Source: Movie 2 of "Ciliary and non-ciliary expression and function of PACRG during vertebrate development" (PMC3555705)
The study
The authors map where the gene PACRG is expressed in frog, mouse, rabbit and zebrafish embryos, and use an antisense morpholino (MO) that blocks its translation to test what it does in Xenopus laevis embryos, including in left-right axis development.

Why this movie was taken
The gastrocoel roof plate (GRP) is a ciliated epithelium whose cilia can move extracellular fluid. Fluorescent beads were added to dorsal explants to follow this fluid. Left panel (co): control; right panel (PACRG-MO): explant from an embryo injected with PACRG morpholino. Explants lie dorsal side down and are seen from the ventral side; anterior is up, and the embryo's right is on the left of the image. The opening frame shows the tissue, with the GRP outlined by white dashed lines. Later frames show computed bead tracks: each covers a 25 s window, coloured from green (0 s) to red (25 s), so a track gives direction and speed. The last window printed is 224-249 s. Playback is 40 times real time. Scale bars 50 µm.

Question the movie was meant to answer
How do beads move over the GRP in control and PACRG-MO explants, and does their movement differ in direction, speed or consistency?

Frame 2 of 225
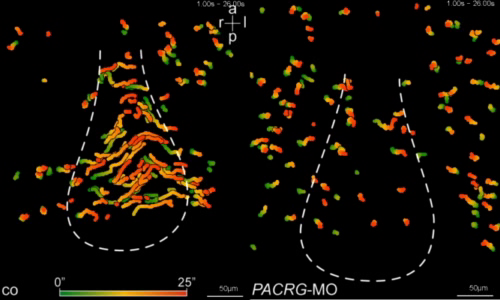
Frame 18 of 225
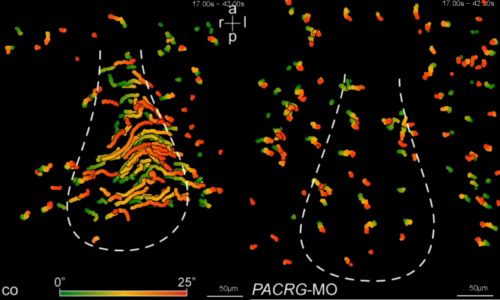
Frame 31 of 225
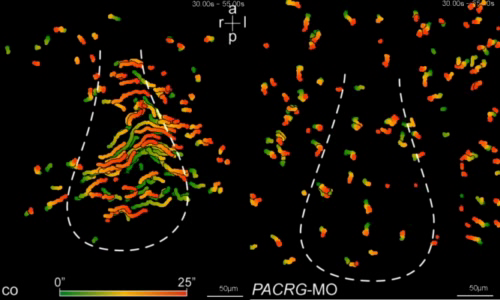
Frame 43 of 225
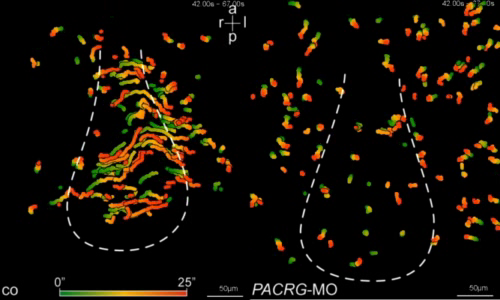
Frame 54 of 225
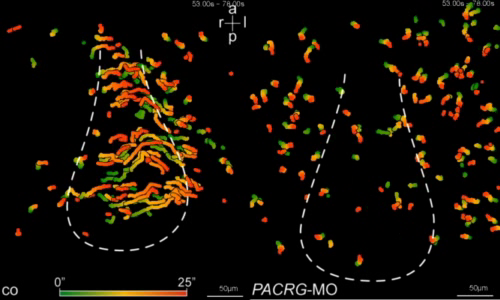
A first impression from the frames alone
Crumpled and hooked bead paths keep returning to one small site anterior to the arch. Seen: hooks, zigzags or compact filled wedges appear in almost the same spot around frames 2-18, 31-54, 97-116, 146-172 and 218-221, while the streams on both sides run smoothly. By eye the sites fall within about 20 µm of each other. The notes treated this as intermittent swirling, and in note 20 partly withdrew it. Recurrence at a fixed position across non-overlapping windows instead suggests a fixed feature of the epithelium. Inference: one or a few cells with a misplaced, upright or immotile cilium, a protruding cell, or a stagnation point where two streams meet. Such a spot would show how well left-right flow tolerates local polarity faults.

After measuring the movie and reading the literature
Beads turn somewhat more in one flow seam
In one control frog embryo explant, bead paths look crumpled on and off near one spot beside a bead-poor pocket, but measured turning and scatter there are only modestly above average and do not point to faulty cilia.

The frog gastrocoel roof plate drives beads leftward. The first reader saw crumpled trails returning to one small site in the control explant and proposed a fixed epithelial fault. The test that this needs, a scan for a unique hotspot, came out against it (p = 0.9995). Cilia staining, raw bead video and further control explants are unavailable, so cause and repetition stay untested.

The crumpled trails themselves are real. They can be seen within about 15 px (21 µm) of (140,111) in all 5 frame groups the reader named, although frame 76 shows smooth arcs there. Figure 6A of the paper shows one episode without comment. Some wedges look like crowding or linking: one forms within about 2 s, and the frame 91-97 clump is many short trails merging.

I rebuilt bead paths from the newest end of each trail and checked them by overlay. At the site, 30 tracks scatter by 34° against a plate median of 21°, the 86th percentile, and both halves of the movie are raised. Beads turn 34° over 8 s against 27° in the interior (29 tracks; single-site p = 0.02, 0.047 after speed adjustment), but the site was chosen by eye, so these values are optimistic. The excess is positive in 4 of 8 windows and negative in 4. None of 30 tracks opposes the local mean overall; 6% do in the even half alone. The same measure reads 63° in the morphant plate. The site is a modest, intermittent feature.

A bead-poor pocket lies about 35 µm to the embryo's right. Its occupancy is 0.12 against 0.39-0.53 elsewhere; it has the highest interior turning, and 4 of 7 interior retrograde tracks pass by it, but neither survives a scan (p = 0.24 and 0.15). Streams splay around it, and 23 of 30 site tracks turn clockwise, a bias that depends on the centre chosen. I favour geometry: a seam between the anterior stream and the arch, at about even odds. That is inference. Scatter remains after a local trend and weakly after speed adjustment, and the site is only slightly slow.

A ciliary fault is not excluded: control SEM of another explant shows one small cluster of abnormal cells, but nothing is visible at the site here. The source analyses whole-plate directionality only. The nearest paper opened simulates swirls over patchy cilia. What is left as new is a descriptive map of one plate. Tracking raw movies of several controls, then staining cilia, would decide.

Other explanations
1) Chance plus selection of a place by eye, about 0.27. FOR: 86th percentile, scan p = 0.9995, positive in 4 of 8 windows. AGAINST: raised in both odd and even windows; single-site p below 0.05 in 20 of 21 centre/radius choices, which overlap and are not independent.
2) Fixed epithelial fault (misplaced, immotile or missing cilium, protruding cell), about 0.13. FOR: control SEM of a different explant shows one small cluster of non-ciliated and non-posterior cells. AGAINST: nothing visible at the site in the opening image; the nearest dark/bright object is at about (111,137), roughly 39 px or 54 µm away; almost no reversal. Untested: no cilia or cell borders were imaged in this explant. A fault could also underlie the pocket.
3) Tracking or rendering artefact as the whole cause, about 0.10. FOR: the wedge forms within about 2 s (frames 32-34) and the frame 91-97 clump is many short trails merging; the site's track birth rate, 8.9 per 100 bead-seconds, is the highest of six places checked, though only just (6.5-8.5 elsewhere); its death rate, 9.5, is second highest (others 6.0-15.8). AGAINST: smooth J-shaped hooks occur apart from the wedges. The authors' own linking could not be tested.

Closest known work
Nearest opened: PMC12779159 (passages): simulated patchy cilia give local swirls that temporarily trap particles. Same: local rotation above a ciliated sheet. Different: simulated airway-like clusters, no frog plate. Left as new: only a descriptive local map of one frog control plate, with a bead-poor pocket and a moderately scattered edge.
PMC3555705 (source, opened): same explant, whole-plate rho only.
PMC3772795 (opened, passages): same assay in frog, control rho 0.82 ± 0.12, velocity 2.54 ± 0.94 µm/s; mentions turbulent, attenuated flow after ATP4a manipulation; no local map found.
PMC5510807 (opened, passages): intra-patient variability of airway bead flow; no eddy found.
PMC2814853 (opened): polarity of node and GRP cilia; search words for vortex, turbulence and beads gave no match.
PMC6124027 (not opened, abstract only): simulated mouse node flow with few cilia.

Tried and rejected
Hue-based headings inside trails: too noisy on overlay. First head detector: its map had a low-coherence cell near (132,111), but detections were sparse, and the better detector did not keep it among the lowest. Sharp-hook rate map: led by slow beads beyond the plate's left edge, not the site. Compact-blob map: 5 events in the whole control panel, too few for a test. Scan tests: site turning p = 0.9995, interior maximum p = 0.24, retrograde cluster p = 0.15; none significant.

